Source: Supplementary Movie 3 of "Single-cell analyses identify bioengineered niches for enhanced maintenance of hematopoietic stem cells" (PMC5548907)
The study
The authors sort hematopoietic stem cells (HSCs) and three closely related multipotent progenitor populations (MPP1, MPP2, MPP3) from mouse bone marrow, measure gene expression in single cells, and follow single cells in culture by time-lapse microscopy.

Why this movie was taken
It is one of four example movies, one per population; this one is MPP2 (Lin- c-Kit+ Sca-1+ CD150+ CD48+ CD34+). Cells are in basal serum-free medium with SCF and Flt3 ligand. The grey images appear to be transmitted light; no fluorescent marker is mentioned. The large circle is one microwell, 100 µm wide. Images were taken every 3 h at 5x magnification; the printed clock runs from 0 to 120 h over 41 frames. No scale bar is seen. The authors scored cells as dead when they stopped moving. The description says a single MPP2 cell, but two small objects are visible at 0 h; the paper does not explain this.

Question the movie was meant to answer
Does an MPP2 cell divide in culture over five days, and if so, when and how often?

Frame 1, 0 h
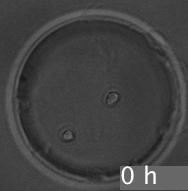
MPP2 cells sit just downstream of the hematopoietic stem cell; in other work they are short-lived multipotent progenitors biased toward megakaryocyte, erythroid and myeloid output. In the marrow, niche cells supply the signals that keep such progenitors alive and cycling. Here the hydrogel well replaces the niche, and two ligands stand in for it: SCF, which activates c-Kit, the receptor used to sort these cells, and Flt3 ligand, whose receptor is probably low on MPP2. Both receptors signal through PI3K–AKT and RAS–MAPK to support survival and G1 entry, so the experiment asks whether this minimal input lets a progenitor divide, and how soon and how often.

At 0 h no division is visible. Two separate, compact bodies rest on the well floor, roughly 7 to 8 µm across if the well is 100 µm, a size that fits small primitive blood cells. The one nearer the centre is slightly oval and the other smaller and rounder, but neither shows a cleavage furrow. Both could be live progenitors, sisters from a division before filming, or one cell beside a dying cell or debris. A single still cannot separate these; movement, the authors' criterion for life, will help. Cell-cycle phase cannot be read without a marker.

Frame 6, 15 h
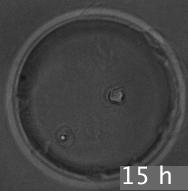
The two bodies have parted ways: one progenitor stays active while its neighbour dies. The outlying body has a blunt corner at 0 h, is smooth and round at 3 and 6 h, collapses by 9 h into small refractile fragments, and by 15 h is a single bright speck inside a faint ring, either a membrane ghost or diffraction around the speck. The early rounding hints that it began as a live cell, though focus may contribute. The two granules at 12 h are far too small to be daughters. Apoptosis with later membrane failure probably fits best, from sorting stress or too little survival signalling, though necrosis cannot be excluded without a death marker. This makes inert debris the least likely of the earlier options.

The central cell repeatedly changes outline, from oval to round at 9 h and then angular and broader by 15 h, while staying within about 3 µm of its place. Such reshaping implies a working actin cortex, so it is alive by the authors' criterion. Its broader profile may reflect growth in G1, but spreading or focus could do the same. It has not divided.

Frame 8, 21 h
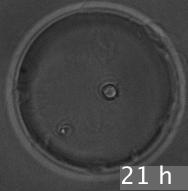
The surviving MPP2 cell is still changing shape and shifts slightly across the well floor, but it has not divided. By 18 h it has polarised into a broad body with a blunt, narrower end, and by 21 h it has drawn this in and become smooth and round. Relative to the well, its centre has moved about 2.5 µm toward the well centre, roughly a quarter of its diameter, while the dead remnant hardly moved. The narrower end lay on the side away from this movement, so it may have been a contractile rear, as in other crawling blood cells. However, drawing in one end would by itself move the centre a little, and 3 h sampling cannot separate the two.

The rounding could be preparation for mitosis, but mitosis usually lasts under an hour and this cell also rounded at 9 h without dividing. Simple retraction of the protrusion is at least as likely.

The dead neighbour's remnant stays put as a speck with a faint arc, which supports the earlier reading of death.

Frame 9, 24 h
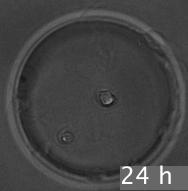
The surviving MPP2 cell has left its rounded state without dividing: by 24 h it is one angular body with corners on opposite sides and a more textured interior, with no furrow or second cell. The 21 h rounding was therefore not the start of a division, and fits a passing contraction of the actomyosin cortex. The corners are probably local actin-driven protrusions, with as little net travel as before, only about 2 µm relative to the well. A day without division leaves open whether this progenitor is slowly completing G1 or already in S phase.

The dead neighbour now shows a pale, nearly complete ring of roughly cell size, with the bright granule off-centre inside it. That off-centre position favours a membrane ghost over diffraction around the speck, although focus may contribute. The remnant has moved only about 1 µm relative to the well, as expected of an inert body.

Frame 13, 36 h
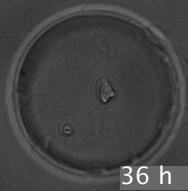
The surviving MPP2 cell enters a more motile phase, extending and withdrawing protrusions without dividing. It moves about 8 µm across the well by 27 h, returns by 30 h with a thin tail-like process, then carries several short projections and a broad curved fold at 33 h. The remnant barely moves between 27 and 36 h, so the return is real migration, yet the cell ends near its 24 h position. Random crawling fits a well with no obvious guiding gradient; c-Kit signalling by SCF, which promotes motility in other work, may contribute.

The fold at 33 h could suggest two cells, but at 36 h one kite-shaped body, about 13 µm long, remains. It looks broader than early on, consistent with G1 growth, though flattening could explain this.

The dead neighbour is now a compact ring with a dark centre. That change could be shrinkage or focus, so the 24 h membrane-ghost reading is less secure.

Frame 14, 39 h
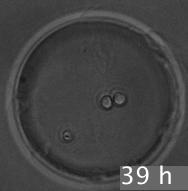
The surviving MPP2 cell has completed its first visible division: the single kite-shaped body at 36 h is replaced at 39 h by two rounded cells side by side, separated by a dark cleft. The dead remnant keeps its place in the well, so it is not the source of the second cell. Mitotic rounding, spindle assembly and furrowing all fell between frames, as expected for a process lasting about an hour. Whether a thin midbody bridge remains cannot be resolved.

The daughters are similar in size, each about 8 µm across, close to the founder at 0 h. Two such cells imply roughly doubled volume, which supports the earlier suggestion of growth. If S, G2 and M took 10–15 h, as in many mammalian cells, S phase probably began around 21–29 h, after a long G1 or exit from quiescence. Serum-free medium with SCF and Flt3 ligand thus permitted this progenitor to divide, but without a cytokine-free well the movie cannot show that either ligand drove it. Similar size does not show equal fate.

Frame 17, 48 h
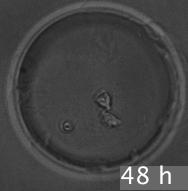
Both daughters are alive and have left mitosis: they lose their round shape, polarise and migrate, with no second division. By 42 h they have pulled apart, joined by a narrow neck. This could be a late midbody bridge, since abscission can take hours, or a trailing tail still touching its sister.

Between 42 and 45 h the pair moves about 14 µm toward the dead remnant's side of the well, swings its axis round and closes up again. The remnant holds its place, so crawling is likelier than drift, although loosely attached live cells could be carried further. Travelling together suggests a persisting bridge or sister adhesion.

By 48 h one daughter is wedge-shaped with a tail pointing at its sister, and the other is flatter and ragged, their tips nearly touching. They are about 12 and 14 µm long, from spreading and possibly G1 growth. Nine hours is short for another full cycle, so the lack of division does not suggest arrest, and shape alone does not show different fates.

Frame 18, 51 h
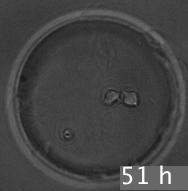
The two daughters are still moving as a pair, without a second division 12 h after the first. Measured against the well and the dead remnant, which shift together in the frame, the pair has travelled about 15 µm away from the remnant, reversing much of its earlier approach, and its axis has turned by at least 60°. This reversal argues against attraction to the dead cell and fits undirected crawling.

Both sisters have pulled in their long tips and become compact, angular cells about 9–10 µm across. The one that looked flat and ragged at 48 h is therefore probably not dying, though which sister is which cannot be traced through the turn. They still meet at a narrow corner. Abscission usually finishes within a few hours, so 12 h of contact makes adhesion, or repeated touching, likelier than an unresolved midbody bridge. Their similar size and activity suggest that both remain healthy in SCF and Flt3 ligand, probably in interphase.

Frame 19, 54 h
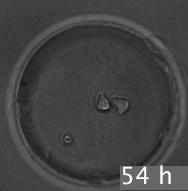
The two sisters keep crawling as a loosely associated pair, and each rebuilds its polarity independently, with no second division by 54 h, 15 h after the first. Corrected for the shared shift of well and remnant, both move about 6 µm back toward the well centre. Their spacing and axis barely change, so each can probably be matched to its 51 h position.

The sister nearer the remnant has become a smooth teardrop whose tip points across the pair's axis, while the other is flatter and angular, with a concave side and a corner reaching toward its sister's flank. The narrow corner-to-corner contact is gone, leaving a thin gap. This further weakens the midbody idea and favours transient touching or weak adhesion, though fine processes would be unresolved.

The teardrop's taper could be a contractile uropod, but it does not lie opposite the net movement, so cortical remodelling is the safer reading. The shape difference is probably momentary, not evidence of different fates.

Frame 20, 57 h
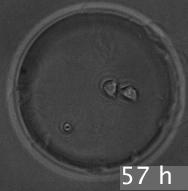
The two MPP2 daughters are still in interphase and crawling as a pair, 18 h after they first appeared as separate cells. Allowing for the shared shift of well and remnant, both move about 5 µm away from the remnant, largely undoing their previous step toward the well centre. This back-and-forth again fits crawling without a sustained guiding cue.

Each sister has reset its polarity. The one nearer the remnant has lost its teardrop tip and is now D-shaped, its flatter face toward its sister. The other has filled in its concave side to form a wedge, with its narrow end toward its sister and its broad end outward; as it moved outward, this could be a wide actin-driven front and a contractile rear. A faint thin projection beside that narrow end may be a membrane ruffle. The small gap persists, so weak adhesion or repeated touching remains likely.

Neither cell has rounded up or furrowed. Primitive progenitors often need around a day per cycle in other cultures, so this is not evidence of arrest.

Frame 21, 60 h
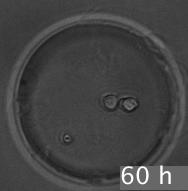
The two MPP2 sisters have paused their shared crawling but keep remodelling, and neither has divided 21 h after they first appeared as separate cells. Once the common shift of well and remnant is removed, the outer sister has hardly moved and the one nearer the remnant has moved only about 1–2 µm, so the back-and-forth of recent intervals has largely stopped.

The sister nearer the remnant has lost its flat face and become almost round, about 8 µm across, probably by withdrawing protrusions under cortical tension. This could precede mitosis, but the founder rounded twice without dividing, and no furrow is visible.

The outer sister has changed from a wedge to an angular body about 10 µm long, with a thinner, dimmer rim toward its sister. That rim is probably a lamella, perhaps expanded from the projection seen at 57 h; if so, the narrow end I called a possible contractile rear was not a stable one. The sisters remain close neighbours, still consistent with weak adhesion.

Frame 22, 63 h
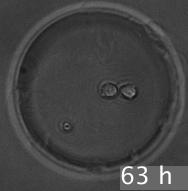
The two MPP2 sisters stay nearly parked side by side, still reshaping their surfaces, and neither has divided 24 h after they first appeared as separate cells. After the shared shift of well and remnant is removed, each has moved only about 1 µm, so the pause in crawling now spans two intervals.

The sister nearer the remnant keeps a rounded main body but has gained a small, uneven bulge on the side facing away from its sister. This is probably a ruffle, a bleb or a short uropod; it is too small to be a daughter cell, and the rounding seen at 60 h has again not led to division. The outer sister has lost the dim rim and become a plump teardrop tapering toward its sister, which supports a short-lived lamella. Continued remodelling shows that both are alive. They could be anywhere from G1 to G2, because slower crawling alone does not mark cell-cycle phase.

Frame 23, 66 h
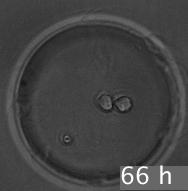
The two MPP2 sisters start to crawl again, slowly, and draw closer together, still undivided 27 h after they first appeared as separate cells. With the shared shift of well and remnant removed, the sister nearer the remnant moves about 2 µm toward the well centre and the outer one about 3 µm, narrowing the gap to a thin dark seam.

The nearer sister has flattened against its neighbour, and its small outer bulge has become a thin, curved rim. This rim lies on the side toward which the cell moved, so it is probably an actin-driven ruffle or lamella; that makes the uropod I suggested at 63 h less likely. The outer sister keeps its teardrop shape, with the tip leading toward its sister's flat face. The tip could be a protrusion or a point of weak adhesion, but it is not behaving as a trailing uropod.

Neither cell shows mitotic rounding or a furrow, so a slow second cycle remains likelier than demonstrated arrest.

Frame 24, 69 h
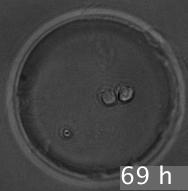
The two MPP2 sisters stay close but reshape the surfaces between them, still undivided 30 h after they first appeared as separate cells. With the shared shift of well and remnant removed, the outer sister moves about 3 µm away from the remnant and the nearer one follows by only 1–2 µm, so the pair's axis turns slightly while its spacing hardly changes.

The outer sister has drawn in its teardrop tip and become a plump, rounded cell with a thin fold beside its neighbour, probably a membrane ruffle. Losing that tip without separating suggests the pair does not depend on one fixed contact point. The nearer sister is also fuller and rounder, but keeps a faint rim on its far side. That rim now trails the movement, which weakens my 66 h reading of it as a leading lamella; it may be a ruffle or a retracting edge.

Both cells are about 9–10 µm across, compatible with interphase growth, but neither shows a furrow, and earlier rounding did not predict mitosis.

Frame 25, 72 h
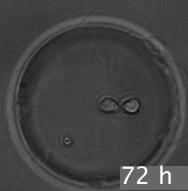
The two MPP2 sisters pull apart yet still meet at a single narrow point, and neither has divided 33 h after they first appeared as separate cells. Relative to the well and remnant, which shift together, the nearer sister hardly moves while the outer one crawls about 4 µm away from it, so their centres go from roughly 11 to 14 µm apart.

Each cell now tapers toward the other, forming a figure-of-eight. Matching tapers are what a link under tension would produce, probably sister adhesion or a retraction tether; a thin intercellular bridge left from the first division is also possible, so my 69 h inference against one fixed contact is weaker. Two protrusions meeting by chance would look similar, and dark edge contrast may exaggerate the join.

Although the shape resembles a late furrow, both bodies were already separate cells, so it is not a new division. Their active remodelling shows that both remain alive.

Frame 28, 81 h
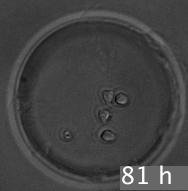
Both MPP2 sisters have now completed a second division: two cells remain at 78 h, and four stand apart at 81 h. One sister could hardly divide twice within 3 h, so each must have divided once, nearly in synchrony. The 39–45 h since the first division rules out arrest and far exceeds the day-long cycle I used as a guide. If S, G2 and M took 10–15 h, S phase began around 63–71 h, implying a long G1. Two cytokines may give limited mitogenic drive, but the study's example MPP3 well, apparently in the same medium, divides about every 15–20 h, so the slow pace probably also reflects the cells themselves. Shared inheritance of cyclins and CDK inhibitors may explain the matched timing.

Before dividing, the pair crawled about 15 µm and largely returned, one sister reaching 14 µm long at 75 h. By 78 h each sister had grown to 10–11 µm across, from about 8 µm at birth. One was smooth and round, perhaps entering mitosis, though its angular sister also divided within 3 h.

The daughters, about 8–9 µm across, are already reshaping. Two lie side by side, but a third sits about equally far, 12–13 µm, from that pair and from the fourth, so position does not show who is sister to whom. The narrower, textured cell is not demonstrably dying.

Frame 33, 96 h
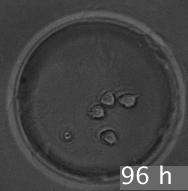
All four MPP2 descendants are alive and back in interphase, crawling and exchanging neighbours, and none has divided again. The count stays at four throughout, 15–18 h after the second division, still well short of the previous 39–45 h cycle, so this says nothing about arrest. At 96 h they are broader, about 9–10 µm across against 8–9 µm at 81 h, which could be G1 growth or flattening.

The lowest cell stays within about 3 µm of its place, if it is the same cell throughout, while at least one other covers about 14 µm in each of two 3 h intervals. The cells go from three-and-one at 84 h to a chain at 87 h, two pairs at 90–93 h, and three-and-one again. Such partner switching favours brief, weak contacts over lasting sister adhesion, and identities cannot be traced, so the sister pairs left open at 81 h stay unresolved.

The narrow, textured cell seen at 81 h was not dying then, since four reshaping cells persist. The outermost cell's fine tail at 96 h may be a uropod or retraction fibre; uneven motility alone does not show different fates.

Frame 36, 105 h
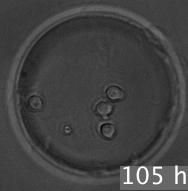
All four MPP2 descendants remain alive without a third division 24–27 h after the second, still well inside the previous 39–45 h cycle, and their motility has become strikingly unequal. One cell leaves the group, covering roughly 15 µm by 99 h and another 24 µm by 102 h if it is the same cell throughout, then stops near the well wall. The remnant and lowest cell hardly move relative to the well, so active crawling fits better than bulk flow. Its stop may reflect the wall or lost polarity; it is compact but not demonstrably dying.

Two other cells meet tip to tip at 102 h, then shift about 8–9 µm and round up by 105 h. This short-lived figure-of-eight weakens the bridge option I left open at 72 h. The middle cell now has a small knob toward the lowest cell, probably a bleb, ruffle or short uropod, and too small to be a daughter. Dispersal could mark early functional divergence, but random motility would do the same.

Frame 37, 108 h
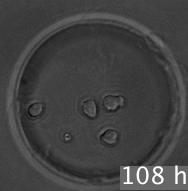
All four MPP2 descendants are alive and remodelling, and none has divided 27–30 h after the second division. The count stays at four, still within the previous 39–45 h cycle. The close column of three has loosened: after removing the shared shift of well and remnant, one cell has crawled about 10 µm away from the lowest cell, which itself moved only 1–2 µm. This again shows that their contacts are weak and brief.

The simplest match makes the middle cell the traveller, now a smooth wedge about 12 µm long that has lost its knob, while the upper cell stays nearly in place and gains one on its outer side. The two could instead have swapped places, with one knob persisting. Either way, the knob is too small to be a daughter and is probably a bleb, ruffle or short uropod.

The cell by the wall has not moved, but it has changed from round to D-shaped, so its stop at 105 h was not death. The lowest cell has grown a pointed corner, probably a protrusion.

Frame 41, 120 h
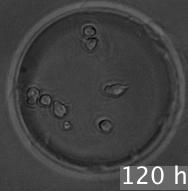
Three of the four MPP2 descendants complete a third division between 111 and 114 h, giving seven cells. The interval since the second division is 30–36 h, shorter than the previous 39–45 h although the medium is the same well's, so the slow pace at 81 h was not fixed. Such synchrony probably reflects inherited cell-cycle regulators and shared cytokines. At 111 h the three mothers were about 10–11 µm across, but the wall cell only 9 µm, so it may simply be behind in growth. The knob had gone, fitting a transient protrusion.

Before dividing, one cell, probably the middle one, crawls roughly 40 µm to the opposite part of the well. By 117 h a daughter of the lowest cell has apparently crossed 35–40 µm to the wall cell, so its abscission finished within 6 h; this makes adhesion likelier for the earlier long-lasting contacts.

The wall cell is still single at 117 h. At 120 h a cluster at the wall holds a two-lobed body, a small round cell and an angular cell, while the central pair is replaced by one elongated body. That body has about the area of one of the pair, so its sister has more likely migrated to the cluster than been hidden by overlap. The two lobes could be the wall cell dividing or two overlapping cells. Seven cells are clear, an eighth possible. This progenitor supported three division rounds in five days, but fate remains unknown.

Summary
MPP2 is an early blood progenitor. Here SCF and Flt3 ligand replace the niche, probably supporting survival and G1 entry through PI3K–AKT and RAS–MAPK, though the movie shows only behaviour, not signalling. Of two bodies at 0 h, one collapsed by 9–15 h and left an inert remnant, probably a dead cell. The other reshaped and crawled, growing from about 8 to 11 µm across, probably through a long G1, and divided between 36 and 39 h. Its two daughters stayed neighbours, repeatedly changing shape. Their rounding at 60 h and figure-of-eight at 72 h were not divisions. Both divided between 78 and 81 h, 39–45 h after the first division. The four descendants then exchanged neighbours and one crawled to the well wall. Three divided between 111 and 114 h, 30–36 h after the second round. At 120 h seven cells are clear, and a two-lobed body at the wall may hold an eighth. No death was evident within this clone.

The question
Yes: this MPP2 cell divided, and its clone passed through three rounds in five days. The first and second rounds are clear: one cell at 36 h became two at 39 h, and two at 78 h became four at 81 h. The third is partly resolved: three of four cells divided between 111 and 114 h, while the wall cell was still single at 117 h and uncertain at 120 h. That makes six definite divisions, possibly seven. Timing is known only to 3 h. The movie therefore answers the question clearly for this founder, assuming the early-lost body was not part of its clone, but one cell cannot represent the MPP2 population.

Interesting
First, the sisters divided within the same 3 h interval after 39–45 h, yet one of their four daughters, also the smallest at 111 h, lagged. Inherited cyclins, CDK inhibitors or growth-factor receptors could set shared timing, with later divergence. The timing is secure, the cause speculative. FUCCI imaging with lineage tracking across many clones would test it.

Second, the third round came sooner than the second in three cells. Cells may shorten G1 as they adapt or begin to differentiate. The study's other example wells, apparently in the same medium, hint that cell type matters too: the MPP1 clone took about 36–45 h between its two rounds, the MPP3 clone about 15–20 h, and the HSC divided only once. I am fairly sure of the intervals but not of a trend. G1 reporters, SCF dose changes and later lineage-marker staining could separate these explanations.

Third, the first sisters stayed close for about 39 h, whereas later relatives dispersed, one stopping at the wall. The two daughters in the example HSC well also stayed together for about 40 h before parting. Adhesion or polarity may have changed, but chance is possible, and identities are uncertain. Imaging every few minutes with membrane and midbody labels, plus integrin or cadherin blockade, would help.

